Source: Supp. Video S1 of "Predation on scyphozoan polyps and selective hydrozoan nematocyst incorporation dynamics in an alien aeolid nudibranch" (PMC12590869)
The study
The authors collect aeolid nudibranchs (shell-less sea slugs) off Mediterranean Israel, keep them in seawater in the laboratory, offer them different cnidarians, and examine how they respond and whether stinging capsules from the prey reach the tips of the cerata (the dorsal appendages).

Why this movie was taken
It documents the behaviour of one Caloria militaris with polyps of the jellyfish Rhopilema nomadica (if S1). In the short-term trials, wild-caught animals 1.5-2.5 cm long were starved for 72 h, then put in a 200 ml bowl with a glass slide carrying 13-28 polyps, each 1-2 mm, and watched under a dissecting microscope for three hours; that this clip comes from those trials is likely but not stated. Single view, natural colours, no fluorescent marker or stain. Polyps have a goblet-shaped body, tentacles and a stalk. Other objects on the background are unlabelled. No clock or scale bar; playback speed is not stated.

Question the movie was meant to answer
How does the nudibranch behave around the polyps, and what, if anything, happens when they come into contact?

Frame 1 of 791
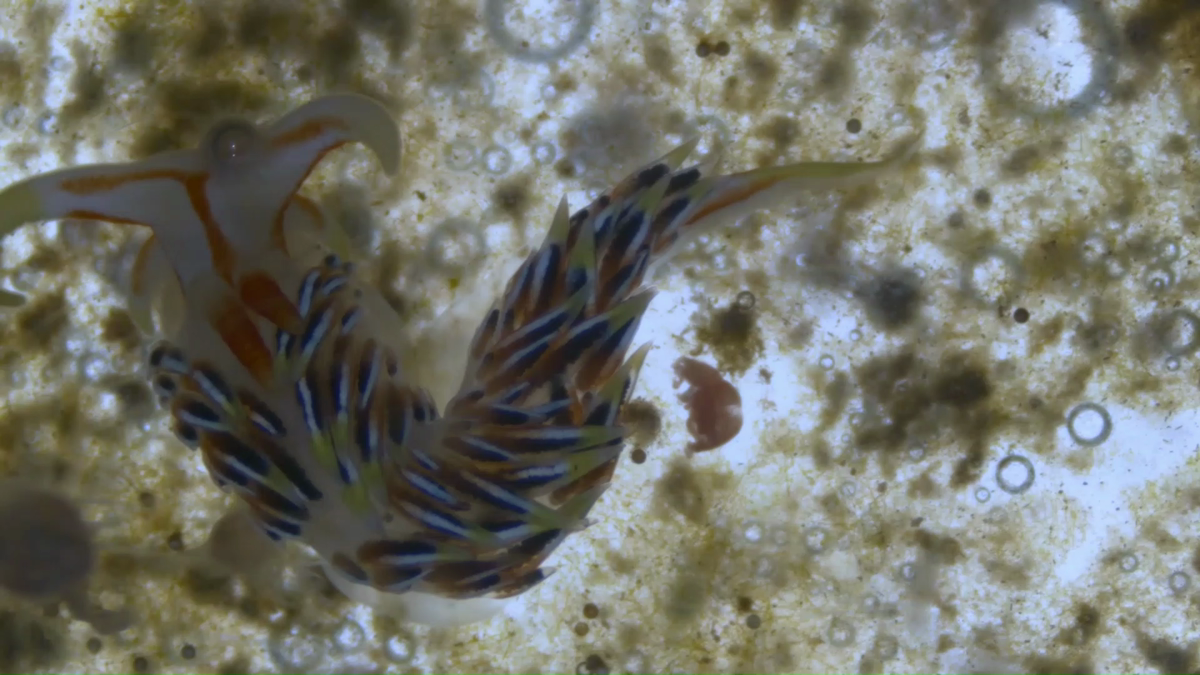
Caloria militaris is a predator of stinging prey, and here it lies bent into a U on a debris-covered surface with a likely prey item already at its head. Its long oral tentacles are spread ahead of the mouth. In aeolids these tentacles sense touch and chemicals at close range, while the rhinophores behind them sample waterborne odours. Behind the head, dense rows of cerata cover the back down to the bare, tapering tail. Each ceras normally holds a branch of the digestive gland, probably part of the dark core seen through its wall, and ends in a cnidosac, where many aeolids store unfired nematocysts taken from prey. The pale tips fit that position, but capsules cannot be resolved here.

A round, glinting body overlaps the front edge of the head between the oral tentacles, and a larger one stands near the front cerata. Both could be polyps, although tentacles are not clear yet. Jellyfish polyps defend themselves by firing nematocysts from their tentacles, so contact tests whether the slug treats them as food, ignores them or recoils. The reddish, lobed body beside the rear cerata may be a contracted polyp or tissue debris. No feeding is visible, and one frame cannot show whether the bend is turning, searching or rest.

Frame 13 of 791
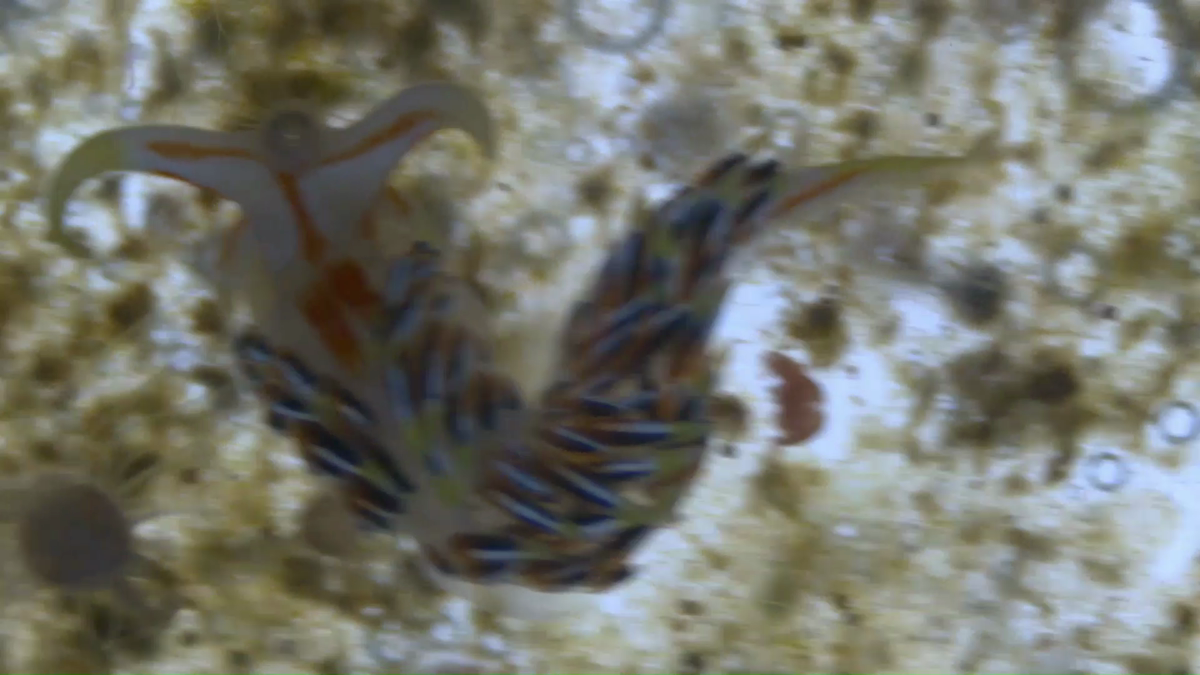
The slug holds its position while living polyps stand open around it, one of them at its head. Its body keeps the same bend, the cerata stay in place relative to the debris, and the oral tentacles remain hooked to either side, so neither crawling nor recoil is visible; most of the displacement is shared by the whole scene.

The rounded bodies beside the front cerata and between the oral tentacles now show fine tentacles radiating from a disc, which identifies both as polyps. The reddish lump, with no such crown, is more doubtful. The polyp beside the front cerata shifts back and forth against the substrate, probably swaying on its stalk as the water moves.

The polyp between the oral tentacles overlaps the front of the head, within reach of touch and taste. In this view, overlap does not prove contact, and I see no biting, swallowing or polyp contraction. Nematocyst discharge would be too small and fast to resolve here.

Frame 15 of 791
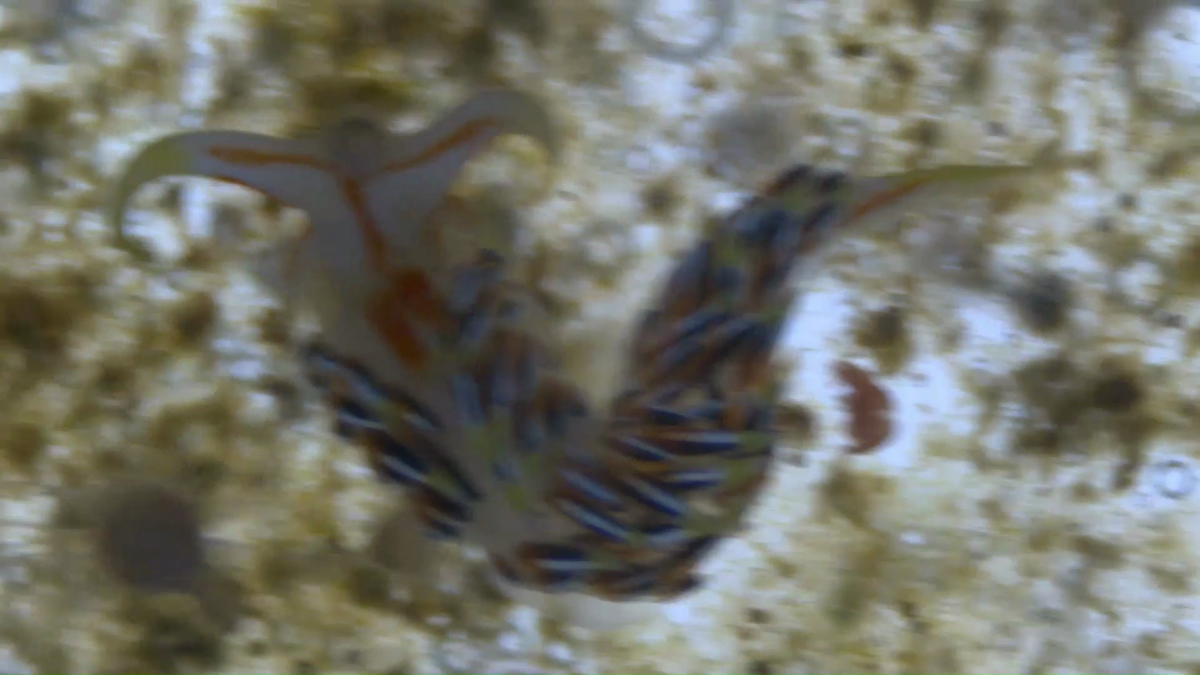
The slug and the polyps around it did not visibly change over these two frames. The whole scene moves together, so the slug has not crawled: its bend, the fan of cerata and the hooked oral tentacles keep their places relative to the debris.

The polyp overlapping the head stays between the bases of the oral tentacles, neither drawn toward the mouth nor visibly contracted. The slug, for its part, neither withdraws its head nor erects its cerata, which aeolids commonly do when disturbed. If the two are touching, no strong response shows yet, but this interval is too short to tell tolerance from lack of contact. The polyp beside the front cerata shifts slightly differently from the slug, which fits passive swaying, although its tentacles are now too blurred to follow. The reddish lump keeps its outline and its gap from the cerata, so it gives no sign of being a living, contractile polyp.

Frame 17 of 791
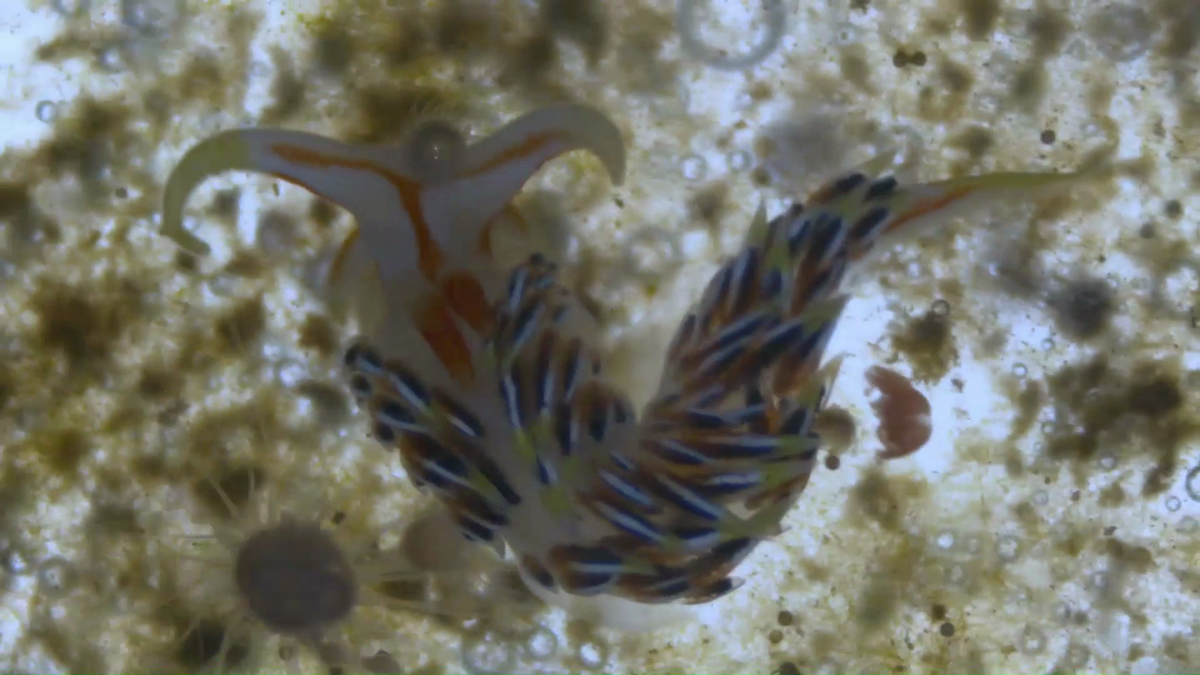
The polyp beside the front cerata is alive and open, and over this interval it swings toward the slug, moving well beyond the shift shared by the slug and debris. Its slender tentacles radiate in all directions, the feeding posture of a scyphozoan polyp, and some now extend toward the cerata. The swing is probably passive bending on its stalk as water moves, since the tentacles do not shorten or close around anything; a polyp standing above the substrate could also seem to shift more if the bowl moved.

The slug stays bent in place, cerata laid back and oral tentacles spread. Tentacles passing near cerata in this view need not touch them, and I see no flinch or bristling that would suggest a painful sting. The round body at the head remains between the oral tentacles, uneaten. The reddish lump, now sharper, has one smooth edge and one ragged edge without a tentacle crown, which further favours a tissue fragment over an intact polyp.

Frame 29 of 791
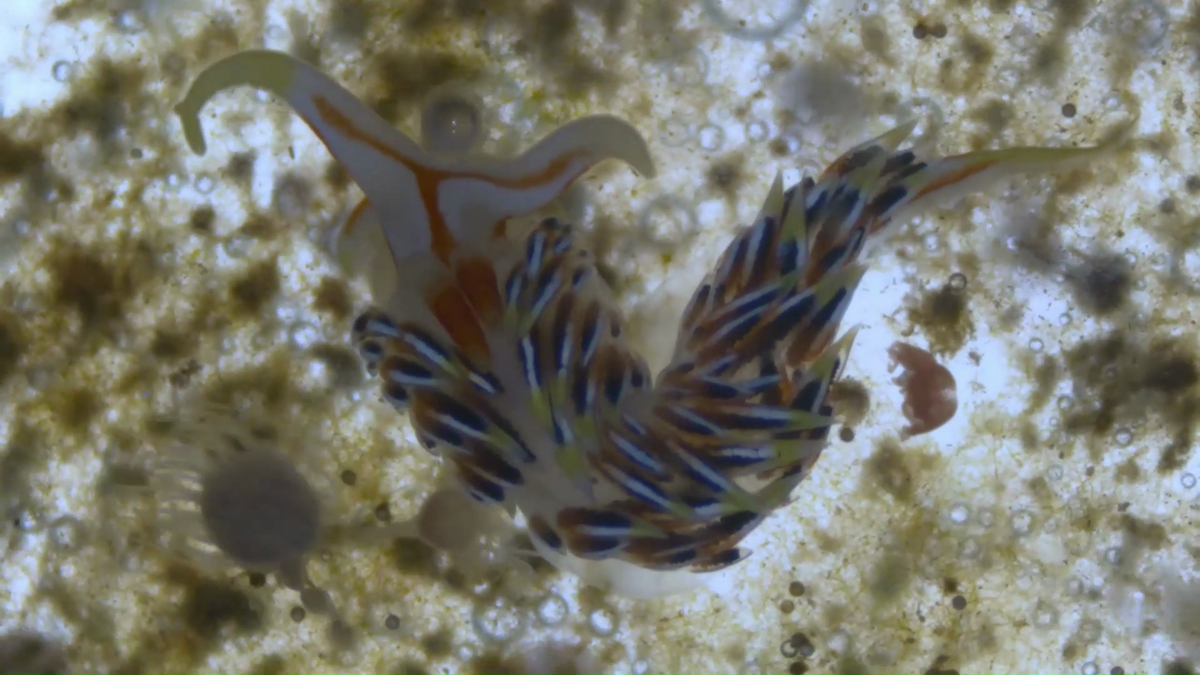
The slug makes its first clear movement of its own, slowly turning its head while the rest of the body stays anchored in its bend. One oral tentacle sweeps forward and straightens as the other swings back, and both move relative to the debris. The change builds steadily, as expected when muscles in the head and neck work against fluid-filled tissue, and looks more like probing than the abrupt withdrawal expected from a painful sting.

The round, probable polyp at the head stays nearly fixed to the background, while the front of the head shifts back from it slightly, reducing their overlap. It remains whole, so the slug has not eaten it; mild avoidance and a simple turn are both possible.

The polyp beside the front cerata swings back and forth, ending farther from the slug. Its stalk is now visible and its tentacles remain extended, strengthening the case for passive swaying over reaching toward the cerata.

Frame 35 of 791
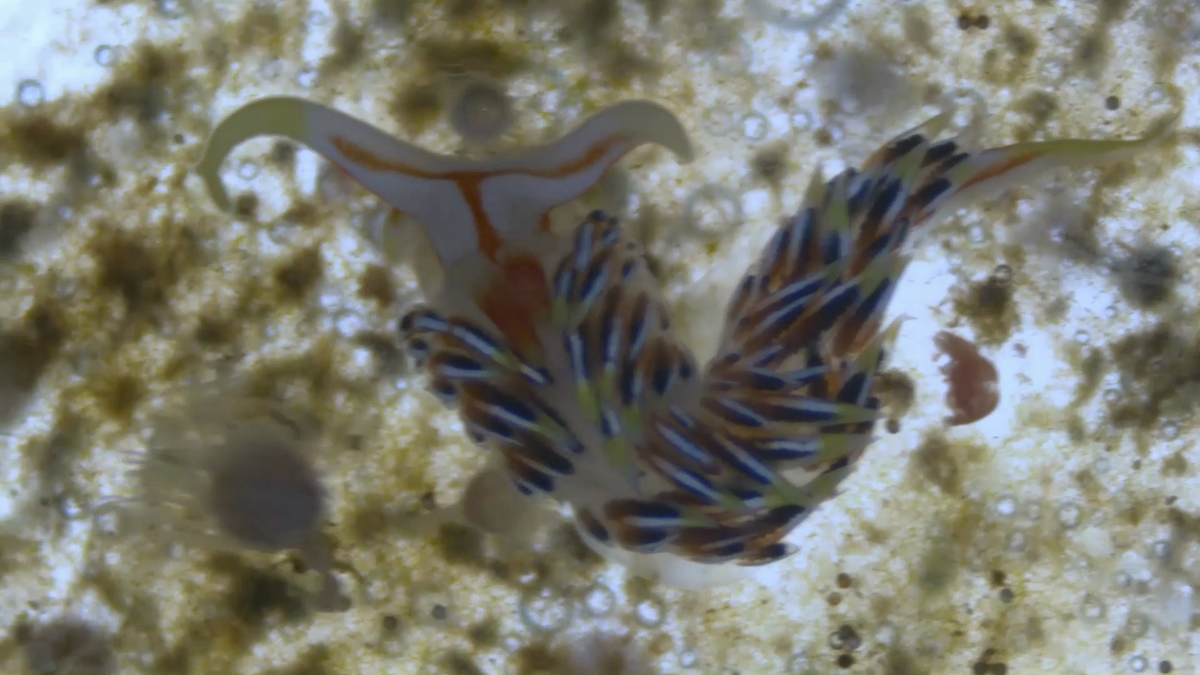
The slug draws the front of its head back a little and levels its oral tentacles, while the rest of the body stays anchored. The tentacle that had swept forward now swings back relative to the debris, turning the head's Y shape into a flatter T, and a narrow gap opens between the head and the polyp in front. Most of this happens in one short step, with little afterward. Muscles in the head and tentacle bases probably drive it.

This could be mild avoidance after touch or chemical detection, or simply the return stroke of a searching sweep. The cerata stay laid back and the slug does not crawl away, so a strong sting response is unlikely. The polyp remains whole.

During the same step the polyp beside the front cerata swings away on its stalk, then partly returns, tentacles still extended. The polyp at the head shifts slightly the same way, so shared water movement, perhaps stirred by the slug, is likelier than active bending. The reddish lump keeps its shape.

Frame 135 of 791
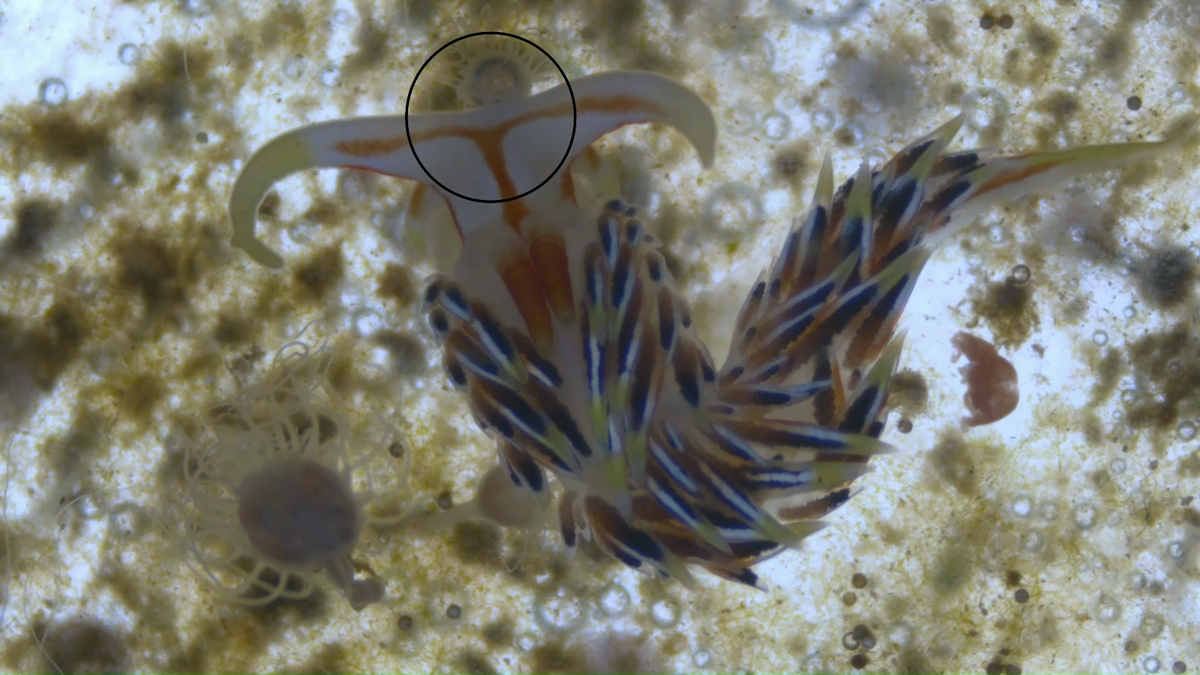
The slug reverses its earlier retreat and brings the front of its head against the polyp, then eases back a little, probably testing it by touch and taste. The neck stretches over roughly the first two thirds of the interval until the head overlaps the near half of the polyp, at a meeting point the authors mark with a circle. The head then gives back about a third of that advance and stays at the polyp's near edge. The trailing foot and tail stay anchored, so this is a reach rather than crawling, and one oral tentacle curls backward as the head advances.

The round body at the head is now confirmed as a polyp by its full crown of tentacles; the glinting ring at its centre is probably a gas bubble resting on the oral disc. The polyp stays open and whole through the overlap and afterward, with no bite visible.

Near the end, cerata around the bend lift and splay, their tips pointing outward. This could be an early defensive bristling to nematocyst stings, although a small posture change could also spread them. The pullback is slight and gradual, not a recoil. The other polyp stays open, its long tentacles clearer mainly through sharper focus.

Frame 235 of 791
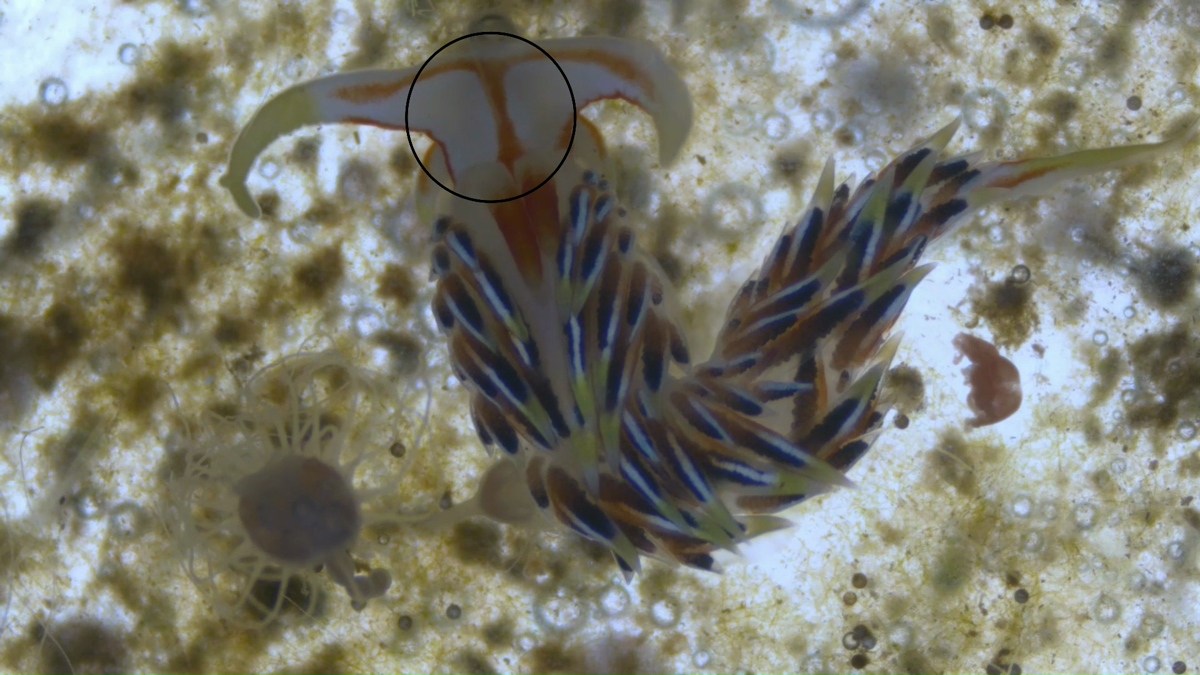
The slug advances its head over the polyp it had been testing, bringing the polyp under the front of the head, where an aeolid's mouth lies on the underside. The advance starts slowly, then speeds up, with the largest step late and a pause after it. The neck lengthens and the front cerata move forward with it, while the tail stays anchored, so the front of the body is stretching or creeping ahead.

The polyp disappears from view as the head slides across it, which shows covering, not swallowing. Biting, or nematocyst discharge against the mouth region, would be hidden here. The slug may be starting to feed, probing with its lips, or simply crossing the polyp.

The rhinophores tilt and shift, and one oral tentacle uncurls outward, consistent with continued sensory sampling. The cerata show no stronger bristling and the head does not recoil, so the earlier splay was more likely postural than a response to stings. The other polyp remains open, tentacles extended.

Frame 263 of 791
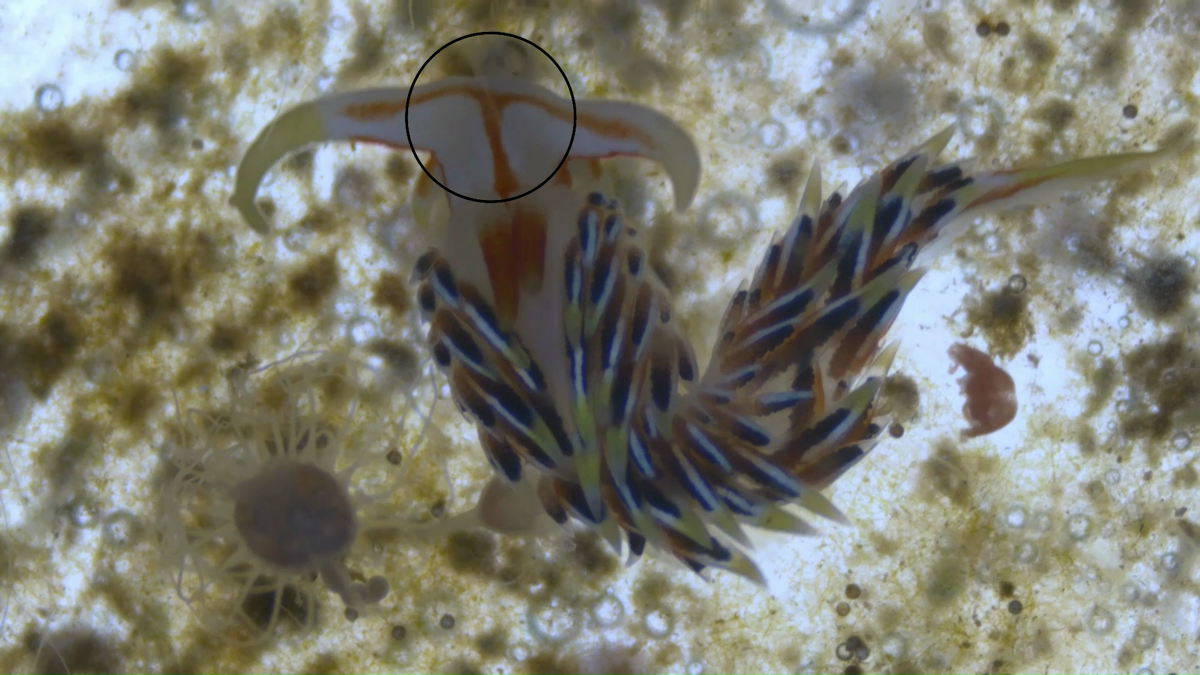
The slug pulls its head back off the polyp, slowly at first and then in a larger late step, so the covering has not ended in a completed meal. The neck shortens and broadens, as expected when lengthwise muscles compress its fluid-filled tissue. The front cerata move back and outward, and the reddish area behind the head, possibly the rhinophores or pigmented skin, changes from a narrow wedge to a broad, divided patch.

Part of a dim, rounded body, most likely the polyp, reappears at the head's front edge. It has therefore not been swallowed whole, though a small bite or continued contact underneath cannot be excluded.

The withdrawal follows close contact, so nematocyst stings or distasteful chemistry may have triggered it; a pause in probing is also possible. Cerata at the bend spread somewhat, but shortening of the body could do this passively. The tail stays nearly in place, and the other polyp remains open.

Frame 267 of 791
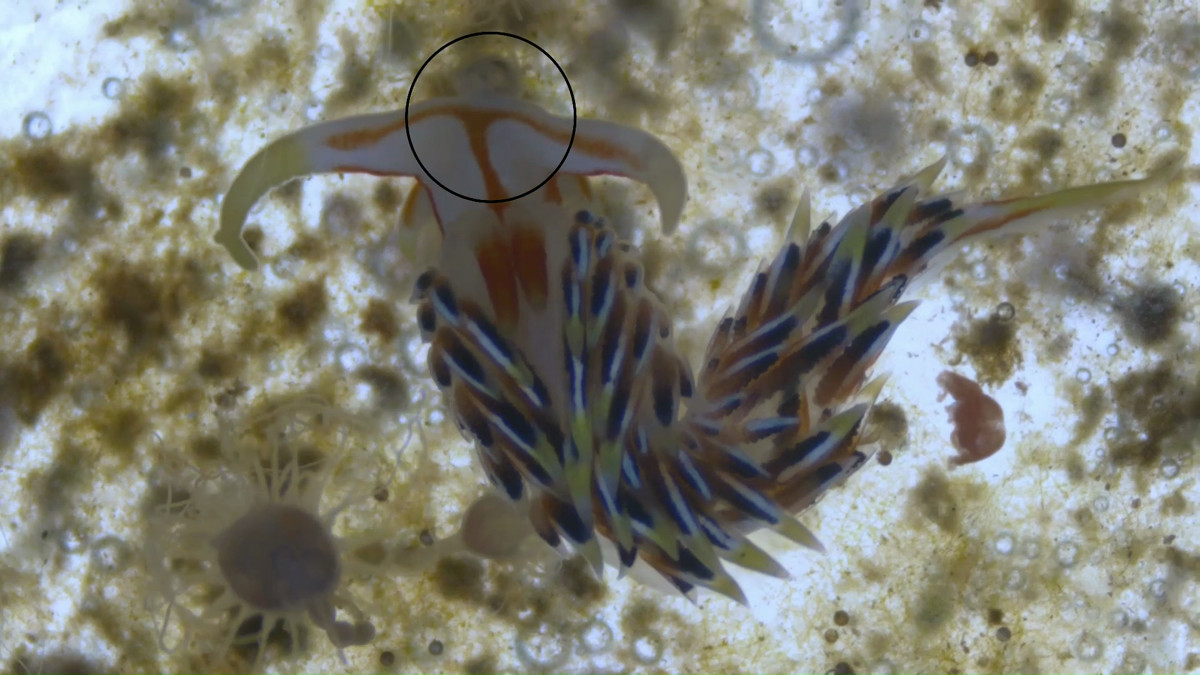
The slug pauses at the polyp after pulling back, its head still against or just beside it. Most of the displacement here is shared by debris, tail and reddish lump, so the slug has not retreated further. Relative to the debris, the front cerata and head edge creep only slightly forward, too little to call a new approach.

The polyp's rounded body is a little easier to see at the head's front edge and looks whole, although its tentacles are indistinct and the side facing the mouth is hidden. The oral tentacles stay curved back and the cerata remain laid along the body. The earlier withdrawal therefore has not grown into an escape or strong bristling, which favours a brief probing cycle or mild deterrence over a severe sting response, though minor stings remain possible.

The paired reddish patch behind the head is now more clearly divided, probably two rhinophores held back side by side. The other polyp, still open, moves farther than the debris, away from the slug, consistent with passive swaying.

